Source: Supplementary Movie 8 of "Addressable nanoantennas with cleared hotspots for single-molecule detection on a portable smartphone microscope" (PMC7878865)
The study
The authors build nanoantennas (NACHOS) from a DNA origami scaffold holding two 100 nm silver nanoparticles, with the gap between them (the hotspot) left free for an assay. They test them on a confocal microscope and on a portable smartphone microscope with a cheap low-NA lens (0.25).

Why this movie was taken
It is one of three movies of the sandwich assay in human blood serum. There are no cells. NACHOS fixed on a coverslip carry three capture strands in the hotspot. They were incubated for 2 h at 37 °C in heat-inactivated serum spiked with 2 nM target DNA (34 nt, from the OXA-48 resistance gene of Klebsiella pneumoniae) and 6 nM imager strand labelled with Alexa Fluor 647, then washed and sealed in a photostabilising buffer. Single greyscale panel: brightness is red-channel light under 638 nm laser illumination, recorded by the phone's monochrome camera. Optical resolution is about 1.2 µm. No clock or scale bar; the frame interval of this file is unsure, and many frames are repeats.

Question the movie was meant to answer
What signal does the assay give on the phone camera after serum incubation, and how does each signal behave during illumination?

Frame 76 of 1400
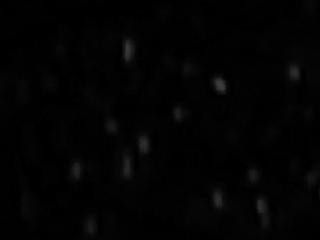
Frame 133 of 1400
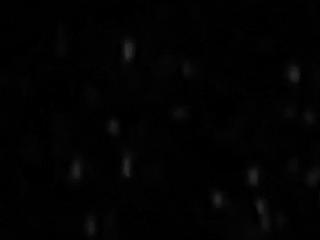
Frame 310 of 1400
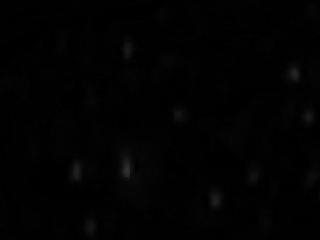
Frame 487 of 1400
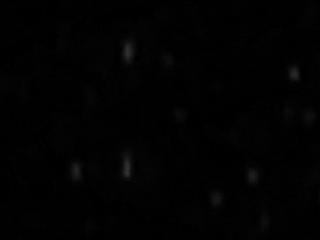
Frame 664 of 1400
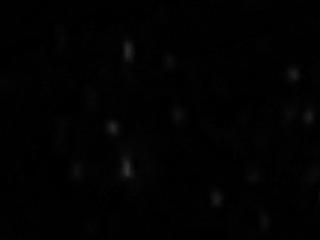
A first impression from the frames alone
A strong hotspot returns after some 825 dark frames and stops again. Frames show this source lit at 76, dark at 80 and in later samples, bright again at 919 and 959, and dark at 999. Place and approximate brightness match. Notes put the return near 904 and the second loss at 961 to 964. Excess imager was washed away, so the simplest inference is one held Alexa Fluor 647 leaving a very long dark state. A dye stuck to silver and released, a temporarily changed gap, or an imager redistributing within the sealed sample could give the same trace. Complete loss is therefore not proof of bleaching, and a late count would miss intact sandwiches.

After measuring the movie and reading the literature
Glowing dye goes dark, returns a minute later
One bright spot in the serum test switches off, stays dark for about 66 seconds, comes back at the same place and brightness for about 5 seconds and goes off again, a kind of long blinking that the paper already plots for the same dye.

The assay holds a dye-labelled strand between two silver particles, so that a phone camera can see single dye molecules. The first reader noticed a strong spot that went out early, stayed out for most of the movie, came back and went out again.

What could not be tested comes first: there is no lifetime, laser-off period or reactivation pulse in these files, so the cause of the dark time is inferred.

The event is real. The spot at (144,143) has a mean of 47.9 grey levels to frame 76, 2.6 from 79 to 901, 48.7 from 904 to 961, and background afterwards. No sample in the gap exceeds 4.9. The return has the same integrated brightness (ratio 1.07, p = 0.36) and, against four stable neighbours, the same place within half a pixel; with less stable neighbours the limit is nearer one pixel. No other spot switches on at 904. Matching published traces to the movie gives 80 ms per frame: about 66 s dark and 4.8 s back.

The best-supported cause is the first reader's: one held Alexa Fluor 647 leaving a long dark state. The key comparison is movie 1, with a dye built into the hotspot and no target, imager or serum. Of 38 spots that went dark there, 2 returned, one after 710 frames. In movie 8 it was 2 of 21. Over the five Alexa 647 movies opened it was 7 of 149, 5 of them after 100 frames or more; serum movies 9 and 10 gave only short gaps. Three results count against a simple reading: returns in movies 1 and 5 were dimmer (0.55 to 0.80 of the first level); spots first lit late are about as rare as returns; and a third of antennas carry two imagers. A second dye or a changed gap is therefore not excluded.

The behaviour is already in the source paper. The movie 1 spot is Fig. 3e trace 1 (56.7 s read from the figure, 56.8 s in the movie), and the caption names 'long-time blinking events'. Supplementary Fig. 13 shows the pattern in the serum assay with a longer gap, Supplementary Fig. 12 in buffer. Only this individual spot is unplotted. Minute-scale cyanine dark states are known elsewhere, in thiol buffer (PMC9884076).

A small caution remains: the text ascribes signal loss in the assay movies to bleaching, yet a few losses reverse, so a late snapshot undercounts slightly. Interest is low.

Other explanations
1. Two imagers in one antenna, the second dark from the start. About 10%. For: about a third of antennas hold two imagers; unequal returns in movies 1 and 5. Against: equal brightness here; movie 1 is a one-dye sample. It still needs a dye leaving a long dark state.
2. New or redistributed imager from solution. About 4%. For: sealed sample. Spots first lit late do occur: 0 in movie 8 (29 lit at start), 2, 0, 1 and 1 in movies 9, 10, 1 and 5, as rare as returns, so this count alone does not exclude it. Against: six washes; without target, imager binding is only a few per cent (Fig 2f); movie 1 has no imager yet shows returns and one late spot.
3. Gap change, or dye stuck to silver and released. About 4%. For: brightness differs between visits in movies 1 and 5. Against: restored here to 1.07x. Not excluded without lifetime.
4. A different antenna in the same blur. About 1%; position limit 0.5-1 px; chance neighbour within 0.5 um about 0.2% at some 30 spots per field (estimate).
5. Laser, focus, splice or display artefact. Under 1%; no other spot switches on at 904.

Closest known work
PMC7878865 (source, opened) is the nearest: the same kind of trace for single dye, buffer assay and serum assay. Only this individual spot is left as new.
PMC9884076 (opened, passages): single cyanine dyes in thiol buffer, thermal off-state lifetimes 262-623 s at 10 mM MEA, thermal or light-driven recovery. Same: minute-scale reversible dark state. Differs: thiol buffer, no silver antenna.
PMC12510279 (opened, passages): later NACHOS assay whose reader detects single molecules by intensity and temporal blinking. Differs: no long recovery in the passages read.
PMC7426933 (opened, no match to search terms): not useful. PMC4444241, PMC6321339, PMC13204755: abstracts only.

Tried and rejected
The first automatic search gave false hits on noisy multi-level spots, so a strict count replaced it. An earlier rate (3/18, 2/14, 0/23, 3/39, 2/55 in movies 8, 9, 10, 1, 5) drops short gaps and is not used. Counts are too small to compare serum with buffer. Gaussian fits gave no source in the dark windows. A laser event at 76 was rejected since most spots stay steady. Position of the second movie 8 case: shift (-0.3, 0.0) px against references (-0.1 to +0.2, -0.1 to +0.6), offset about 0.5 px, within the limit found above.

